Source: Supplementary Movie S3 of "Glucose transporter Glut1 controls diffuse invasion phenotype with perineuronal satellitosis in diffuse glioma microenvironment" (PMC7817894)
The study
The authors put the histone mutation H3.3K27M, common in diffuse intrinsic pontine glioma, into SV40-immortalized mouse glial cells (OS3) to make the line IG27. They use it to study how glioma cells infiltrate brain tissue and associate with neurons.

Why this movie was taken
It is the cell-tracking movie of an in vitro coculture. Primary neurons from neonatal mouse brains were cultured until they formed aggregates, then IG27 or WT cells were added. Left panel: WT cells (OS3 with empty vector) plus neurons. Right panel: IG27 cells plus neurons. Grey images without fluorescence, apparently phase contrast. Coloured dots with yellow numbers were added afterwards and mark individually tracked cells; strings of dots appear to show their recent positions. The paper describes 48 h of time-lapse imaging and tracking. The clocks printed in the panels are partly cut off; frame interval and scale are not given.

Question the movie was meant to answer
How do individual WT and IG27 cells behave over time in culture with neurons?

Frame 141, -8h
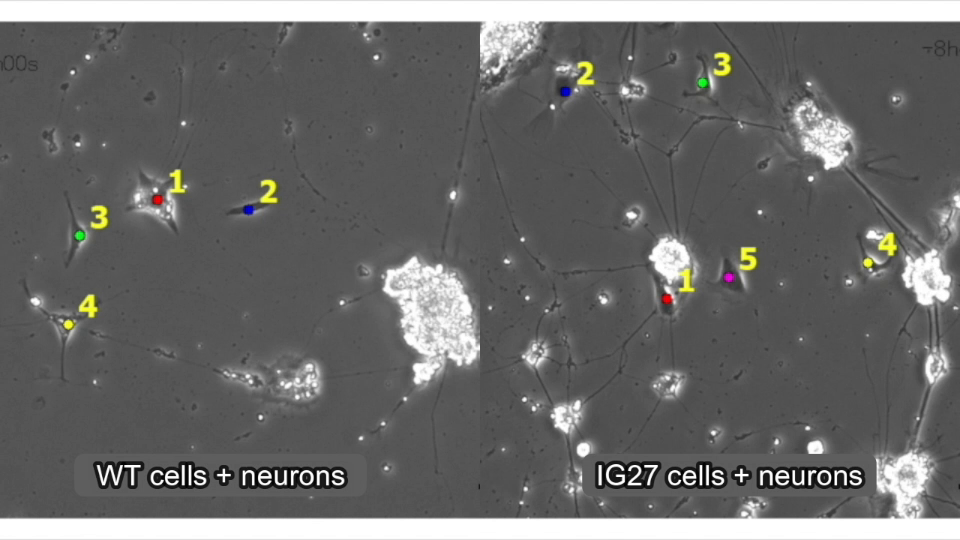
The culture pairs two populations. Neonatal neurons have pulled their cell bodies into tight, phase-bright aggregates and wired these together with neurites, some bundled into taut cables. Onto this scaffold were added immortalized glial cells, which lie flat and thin on the dish. Such cells normally crawl by extending actin-driven protrusions, gripping the substrate and retracting the rear, and contact with a neurite or neuronal cell body can redirect them. In other work, H3.3K27M inhibits the methyltransferase complex PRC2, lowering H3K27me3 and altering gene expression; the tracking asks whether IG27 cells consequently move or engage neurons differently from WT cells.

Both lines have already attached and polarized. WT cells 2 and 3 are spindle-shaped, while 1 and 4 extend several processes; all four sit away from the large aggregate, although cell 4 appears to meet a thin neurite strand leading to a smaller cluster. IG27 cell 1 already abuts an aggregate, cell 5 is spread on open substrate close by, cell 4 lies near another aggregate, and 2 and 3 sit among or near neurites.

No track has built up, so none of this shows attraction yet. The IG27 field also holds more aggregates and neurites, making chance encounters likelier there.

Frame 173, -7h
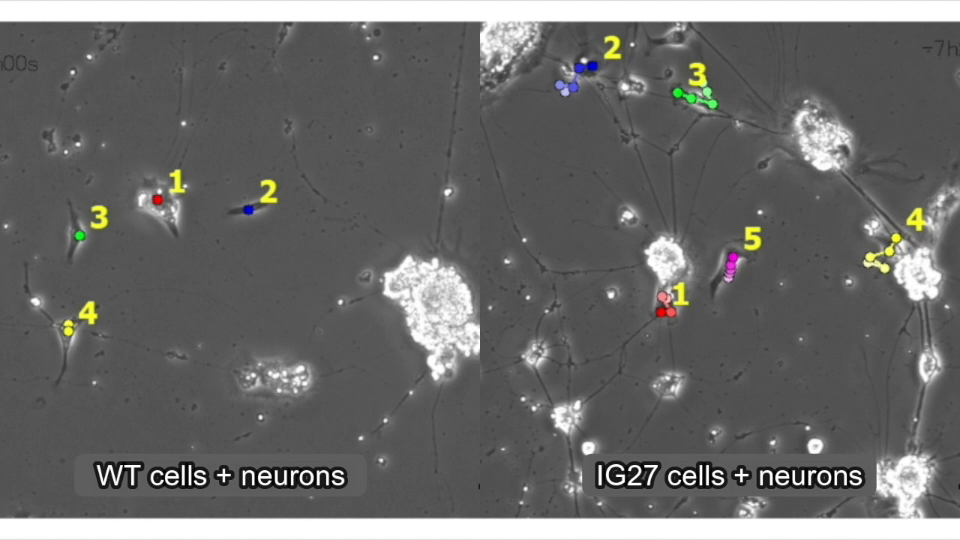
The IG27 cells are now crawling actively, but without a shared heading. Cell 5 pulls its body steadily across open substrate and draws out a long tail behind it, as expected when the front advances faster than rear adhesions release. It runs alongside the nearby aggregate without closing on it. Cell 3 crawls toward a neurite strand, then turns sharply and continues roughly along it, probably using the strand as a contact guide. Cell 4 steps toward its aggregate, backs off, then reaches the cable beside it, while cell 1 shifts slightly away from the aggregate it was touching. This looks more like exploratory probing than settled attachment.

WT cells 1–3 remain essentially in place and cell 4 makes one small step, yet cells 1 and 4 reshape their processes, so they are remodelling without travelling far. The smaller neuronal cluster beside them compacts, probably under its own tension. The WT clock is cropped, but the paper's uncropped movies of these two fields advance 30 min per WT image and 20 min per IG27 image. The WT cells therefore had about 2 h here and the IG27 cells 80 min, so the WT cells are even slower than the panels suggest.

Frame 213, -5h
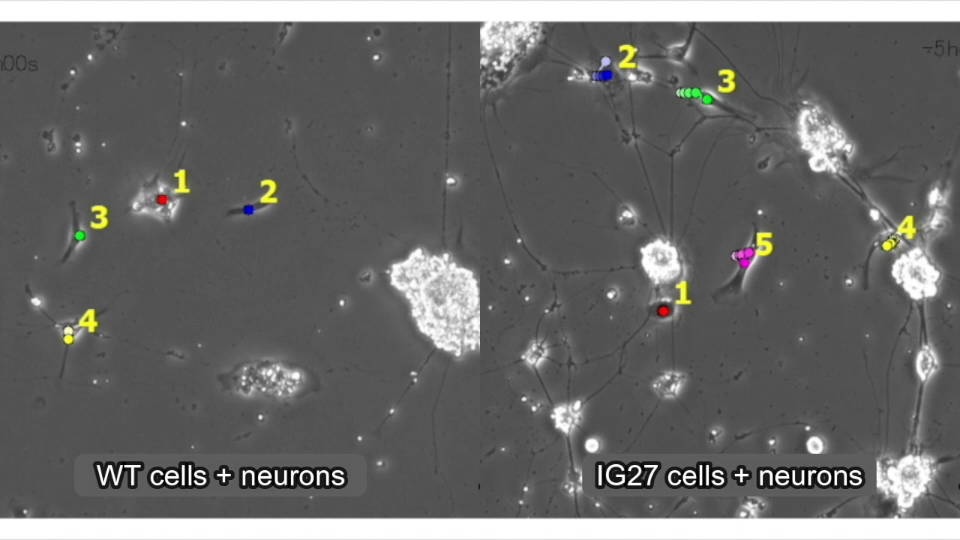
Several IG27 cells now pause or reverse beside neuronal structures. Cell 3 turns back along its neurite strand and advances toward the upper aggregate, the one at the far end of that strand, which supports contact guidance but shows that the strand sets an axis rather than a fixed direction. Cells 1 and 4 nearly stop, one just below its aggregate and the other where cable meets aggregate, and cell 4 extends a long, thin process. This weakens my earlier reading of pure probing: adhesion to neurites or cell bodies may be holding them, though 100 quiet minutes cannot prove attachment.

Cell 5, in the open, first veers away from its aggregate, then stalls and slips back slightly. Its former tail spreads into a broad, lamella-like end while a thin process extends opposite, so two protrusive ends are probably competing and front–rear polarity is being reset.

WT cells still barely travel. Cell 1 pulls in its processes and cell 4 edges away from its neurite strand. Their large neuronal aggregate becomes smoother, consistent with continued compaction.

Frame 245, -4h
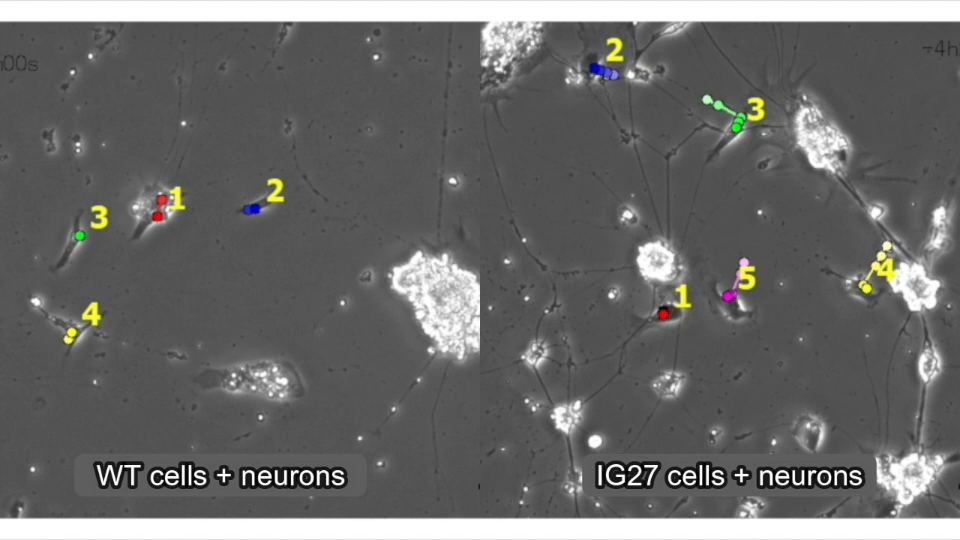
Contact with neurons is proving reversible for two IG27 cells. Cell 4 leaves the junction of cable and aggregate, first moving along the line of its long process, then slowing and stepping slightly back; its pause was therefore not stable attachment, which weakens my last interpretation. The aggregate it left begins to slide slowly along its chain, so the cable starts to lengthen. Cell 3 runs along its strand toward the upper aggregate, stops short and turns, stretching a new process onto open substrate. The strand guides it without committing it to the aggregate. Cell 2 shuttles over a short distance, while cell 1 stays below its aggregate.

Cell 5 resolves its polarity contest: its body flows into the broad former tail, the opposite process withdraws, and the cell rounds into a wide lamella before slowing. Rear detachment and contraction probably drove the rapid phase.

WT cell 1 finally shifts and extends a process, but WT displacements remain small. The smaller WT cluster now spreads a flat extension, perhaps from a glial cell beneath it, so simple compaction no longer explains its behaviour.

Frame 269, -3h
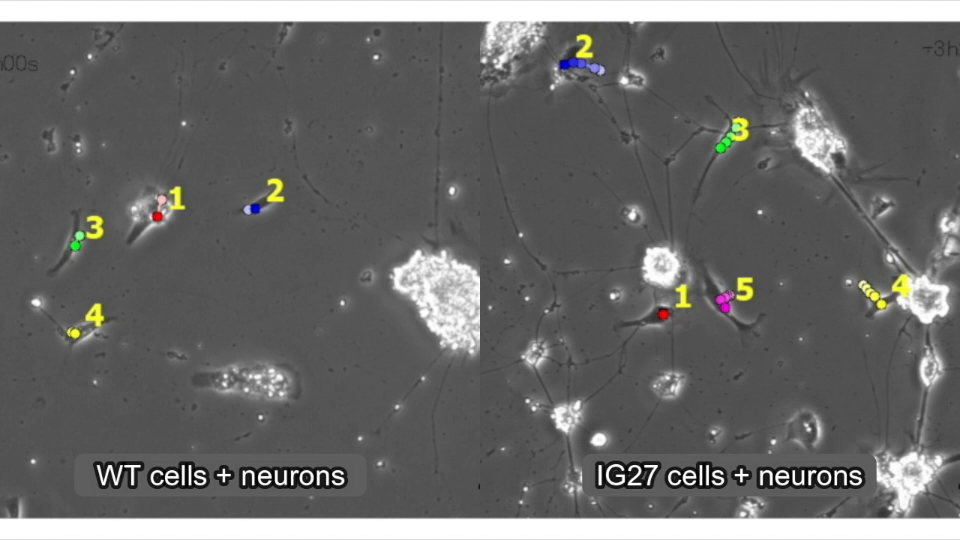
Contact with neurons now looks intermittent: IG27 cell 4, which had left its aggregate, turns back and advances toward it in small, steady steps as its long outward process withdraws. Losing that competing front probably lets adhesion or traction on the aggregate side win, though a random reversal would look the same. Cell 2 stops shuttling and moves toward the large aggregate beside it.

Cell 3 does the opposite, moving its body off the strand into the process it sent onto open substrate. That process lengthens into a long thin extension while the rear still touches the neurite junction. Cell 5 corrects my last note: its polarity contest was not settled. It stretches into a bipolar spindle, one end reaching beside the aggregate and the other branching away, and its body barely moves, probably because the two ends pull against each other. Cell 1 lengthens a process but stays put.

WT cells 3 and 4 make only small shifts, and 1 and 2 hold position. The smaller WT cluster narrows again, so its spreading was reversible.

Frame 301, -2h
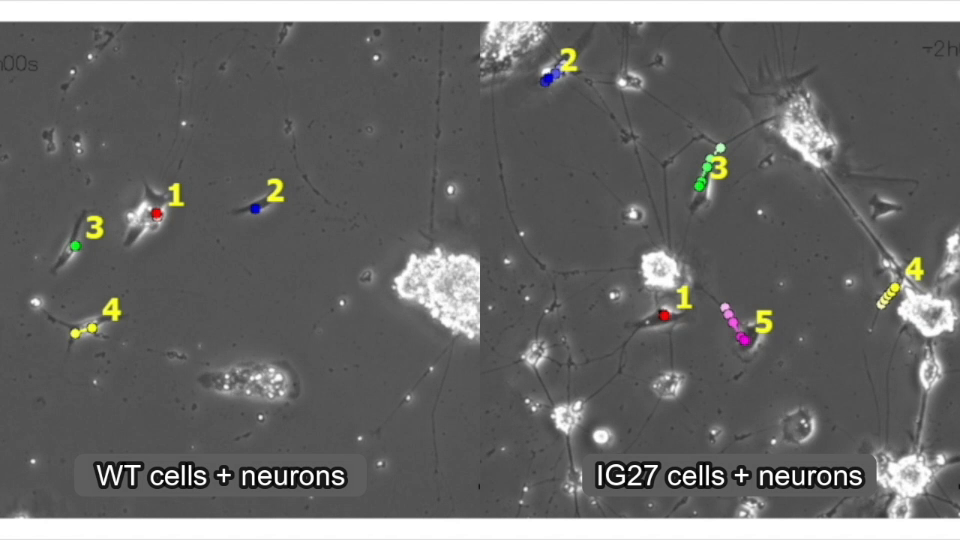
IG27 cell 5 breaks its stalemate in favour of the end facing away from the aggregate. Its body flows steadily toward that branched end, which broadens into a lamella, while the aggregate-side process thins to a fine strand whose tip stays at the aggregate's edge; the cell then compacts and slows. Rear adhesions probably gave way along most of that process under contraction, as in its earlier burst, so proximity to the aggregate was not enough to hold it.

Cell 3 likewise advances into its long process, which shortens and thickens as the body catches up, though a thin trailing strand still joins it to the neurite junction. Cell 4 turns beside its aggregate and climbs back toward the cable junction it had abandoned, trailing a thin process. This return strengthens the case for repeated, reversible engagement, perhaps guided by local adhesion. The aggregate itself keeps sliding away along its chain and the cable lengthens, so the neurons move as well as the cells. Cell 2 continues to the edge of the large aggregate, while cell 1 reshapes its processes in place.

WT cells 1–3 stay put, though cell 1 sprouts new processes; cell 4 makes one late step. Remodelling without much travel still characterizes these WT cells.

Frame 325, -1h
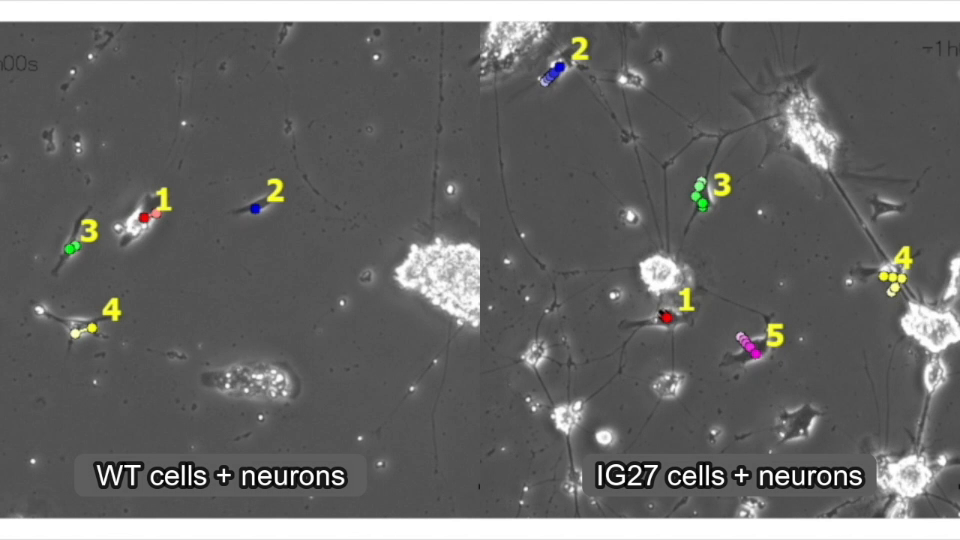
IG27 cell 4 completes its return to the cable junction and leaves again: its body reaches the cable, pauses, then moves off the other way as a broad process spreads onto open substrate. Rapid re-exit again argues against durable capture; a new lamella probably outpulled its cable-side adhesions.

Cell 3 advances behind its long leading process, which now points toward the small aggregate above cell 1, then slows. Its thin trailing strand still joins it to the neurite junction, and tension from both ends could explain the slowing. Cell 5 creeps outward after its burst while its fine tail, the remnant of its old aggregate-side process, stays attached near the aggregate's edge. Cell 2 reverses direction beside the large aggregate, and cell 1 stays put. An untracked, compact cell below cell 5 unfolds into a branched shape.

WT cell 1 takes one step and pulls in its processes; cell 3 barely shifts, while 2 and 4 hold position.

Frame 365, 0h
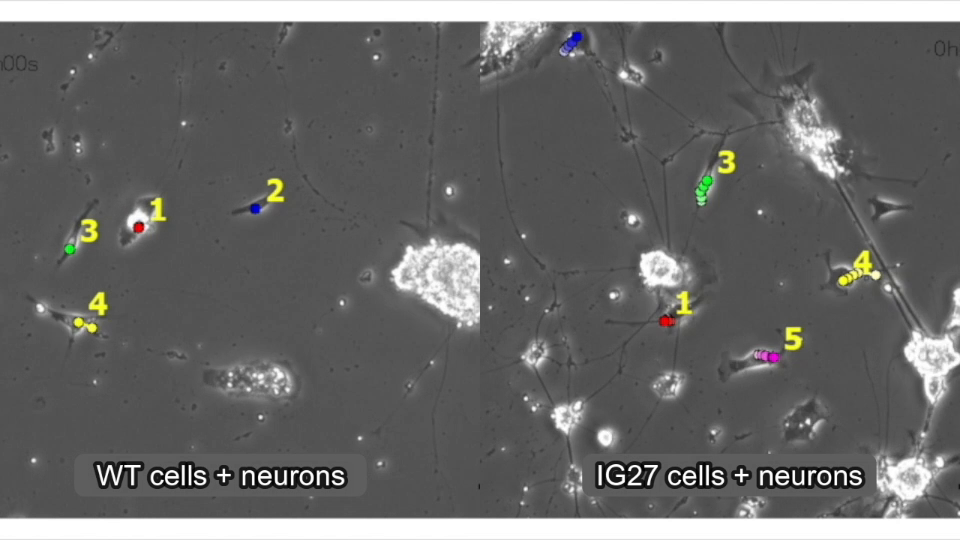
Tension on adhesions now decides several IG27 polarity contests. Cell 4 lets go of the cable with one quick step, then crawls on in small steps behind a spreading lamella, completing its exit. The aggregate at the cable's lower end keeps sliding until it meets the small oval aggregate next in the chain, and the cable lengthens. This slide began hours before cell 4 let go and continues across its release, so pull from neurites farther along the chain is the likelier cause.

Cell 3 reverses. The body stretches back toward the neurite junction while the process facing the small aggregate fades, so the strand I called trailing has become its front. Cell 5 loses the fine strand to its aggregate, then retracts the process beneath it; it elongates sideways, its body shifting slightly opposite the broad end. Cell 2 keeps moving along the large aggregate, and cell 1 extends a long process in place. A thin sheet fans out from the aggregate above cell 1, probably from a flat cell beneath it.

WT cell 1 contracts around its bright granules but keeps a flat end on the dish, so this looks like partial retraction rather than mitotic rounding. WT cell 4 steps once; 2 and 3 hold position.

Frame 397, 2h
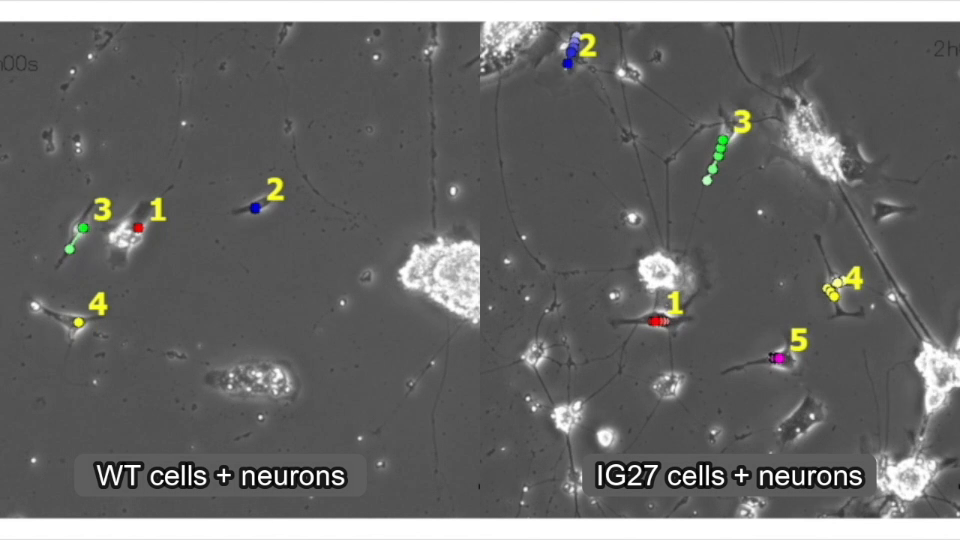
Neurite tension keeps reshaping the scaffold while the IG27 cells reset their fronts. The aggregate at the cable's lower end slides farther along the chain, mostly late in the interval, and the cable stretches with it although no tracked cell touches either.

Cell 3 confirms its reversal, crawling steadily back to the neurite strand beside the junction as its body fills the leading process. Cell 4 first continues away from the cable, then stalls and turns as two opposed processes extend, one long and thin, one broad; neither clearly wins. Cell 5's broad end collapses into a thin tail while its body compacts at the other end, where a small lamella appears. Cell 2 reverses again beside its aggregate; cell 1 draws into a spindle beneath its own, around which the thin sheet stays spread. A flat, ruffling cell spreads from the upper aggregate's flank, probably glial.

WT cell 1 stays contracted, then flattens late as one granule-rich cell, so this was a contraction without division. WT cell 3 takes one step along its long axis; 2 and 4 stay put.

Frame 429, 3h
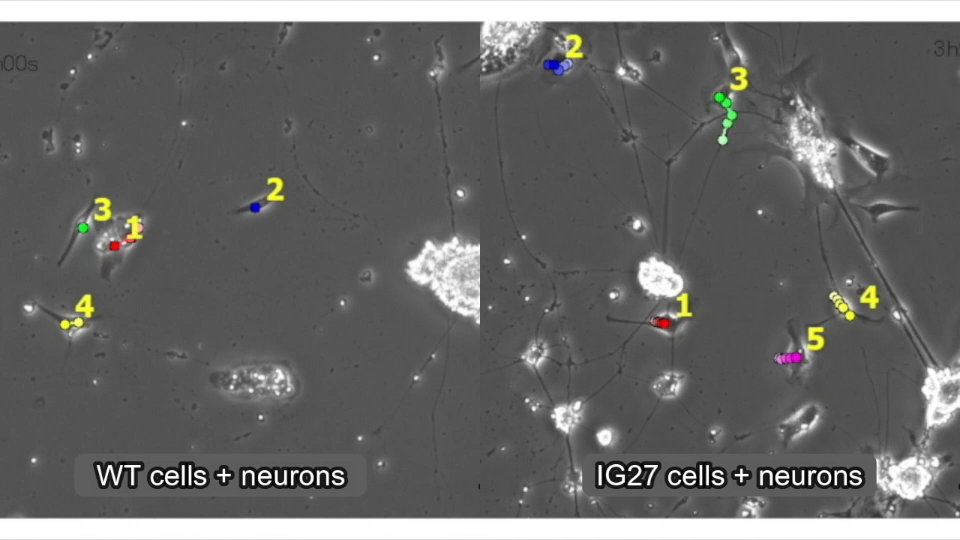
The neurite junction again fails to hold IG27 cell 3: it crawls up its strand, reaches the junction and bends past it, consistent with contact guidance that offers several routes. An elongated cell or process now lies just beyond, but I cannot tell whether it belongs to cell 3.

Cell 4 resolves its stalemate in favour of the broad, forked end, advancing in small, steady steps. Its thin opposite process persists and lengthens late toward the upper aggregate, so it is not simply a passive tail. Cell 5 retracts its tail early, then moves slowly behind its new lamella and sends up a process. Cell 2 turns toward the large aggregate; cell 1 stays put.

The aggregate above cell 1 loses its thin sheet within about 20 min at the end of the interval, and a round body appears at the same flank. A flat cell there has probably rounded up, as cells do on entering mitosis or on losing adhesion. The flat cell on the upper aggregate's flank draws out into a spindle beside it, while thin sheets spread from the opposite side, probably glial lamellae.

WT cell 1 respreads and makes several steps, showing that WT cells can travel. WT cell 4 steps once, late; 2 and 3 hold position.

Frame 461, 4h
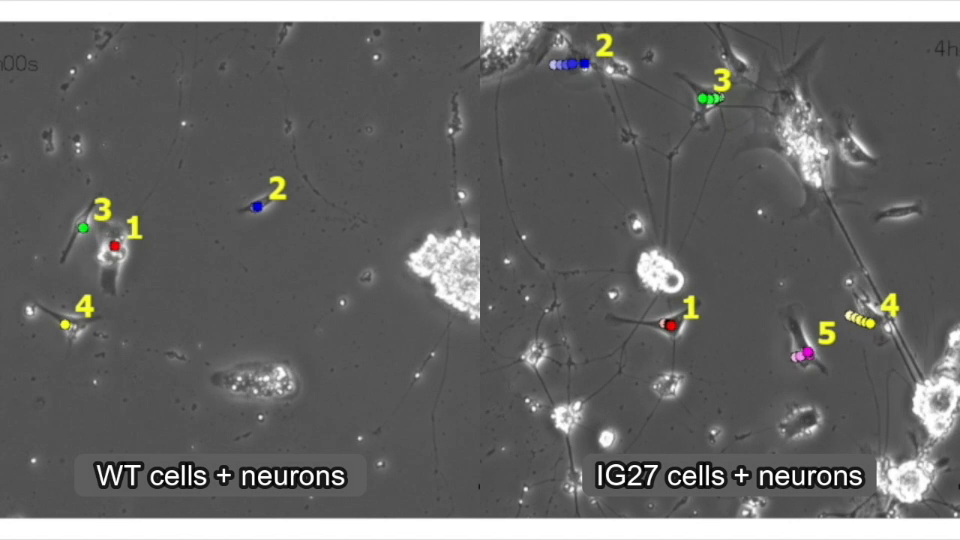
IG27 cell 4 returns to the neuronal cable, this time partway along it, about two hours after stalling on open substrate. Its thin process toward the upper aggregate abruptly shortens and straightens midway through the interval, probably because its tip adhesions failed under tension, and then keeps withdrawing. The body nevertheless advances in even steps before and after, so traction at the forked front, rather than recoil, probably drives it; by the end the cell lies against the cable.

Cell 2 gives up its turn toward the large aggregate and crawls steadily away, another reversible approach. Cell 3 creeps beyond the junction, then slows and spreads several processes, weakening its commitment to one route. Cell 5 lengthens and broadens its upward process, turning into a spindle while its body barely advances. The untracked spindle near the upper aggregate pulls in its long process. The round cell on the aggregate above cell 1 stays smooth-edged, phase-bright and attached throughout; this stability fits a cell held rounded in mitosis better than a blebbing, dying one, though weak adhesion could look similar.

WT cell 1 stops stepping but extends a broad process; the other WT cells hold position.

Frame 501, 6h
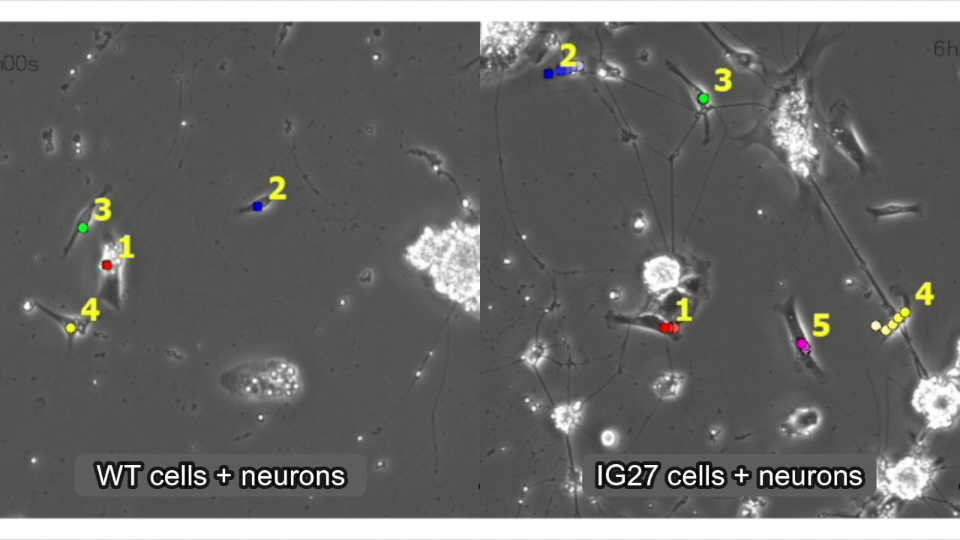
The neuronal cable proves to be a passable surface rather than a trap: IG27 cell 4 reaches it, turns sharply and crosses in even steps to the far side, trailing a process that shortens late. The cable's strands draw together and it bends slightly where the cell crosses, so traction from cell 4 may be deforming it, though neurites can also zip together unaided.

The round cell on the aggregate above cell 1 probably divides. After about two hours rounded, it broadens, and within some 20 min two dark, flat cells lie side by side at that flank, with a bright seam between them and lamellae spreading around both. A second cell hidden under the aggregate remains possible, and nothing here shows whether the pair is IG27 or primary glia. Cell 1 then shifts slightly away. Cell 2 reverses again toward the large aggregate, cell 3 stretches into a spindle without travelling, and cell 5 creeps toward its newly forked upper end.

WT cell 1 steps once, early, its bright granules still clustered; cell 4 barely shifts and 2 and 3 hold. A beaded strand above the large WT aggregate swings and curls, probably a neurite that lost anchorage.

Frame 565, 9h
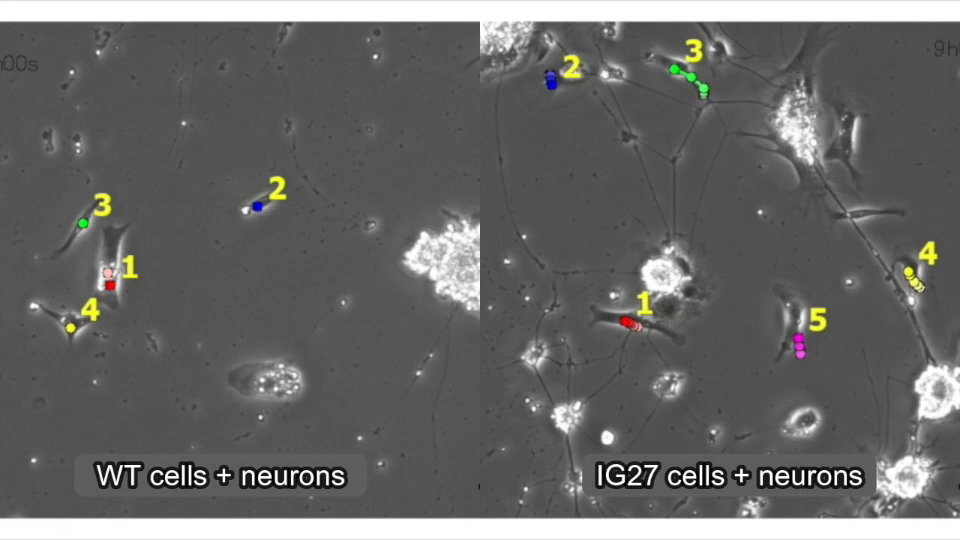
IG27 cell 4 makes the neuronal cable look like a guide as well as a passable surface: after crossing, it turns and creeps in small steps beside the cable toward the upper aggregate. Adhesion to the neurites, or to material they deposit, could bias it this way. An untracked spindle-shaped cell reaches the same cable from open substrate and extends a process across it.

Cell 3 lingers at the neurite junction, then late in the interval flows rapidly into its long process and leaves; rear adhesions probably yielded to contraction. Cell 5 barely moves until its upper end broadens, after which its body starts toward it, as if the new front had finally gained traction. Cell 1 crawls steadily along beneath its aggregate, while cell 2 lingers beside the large one.

WT cell 1 takes small steps as a process grows from its opposite end; WT cells 2–4 scarcely travel. The curling WT strand shortens down into the large aggregate, as a neurite would when its far end has let go and its own tension and contraction reel it in.

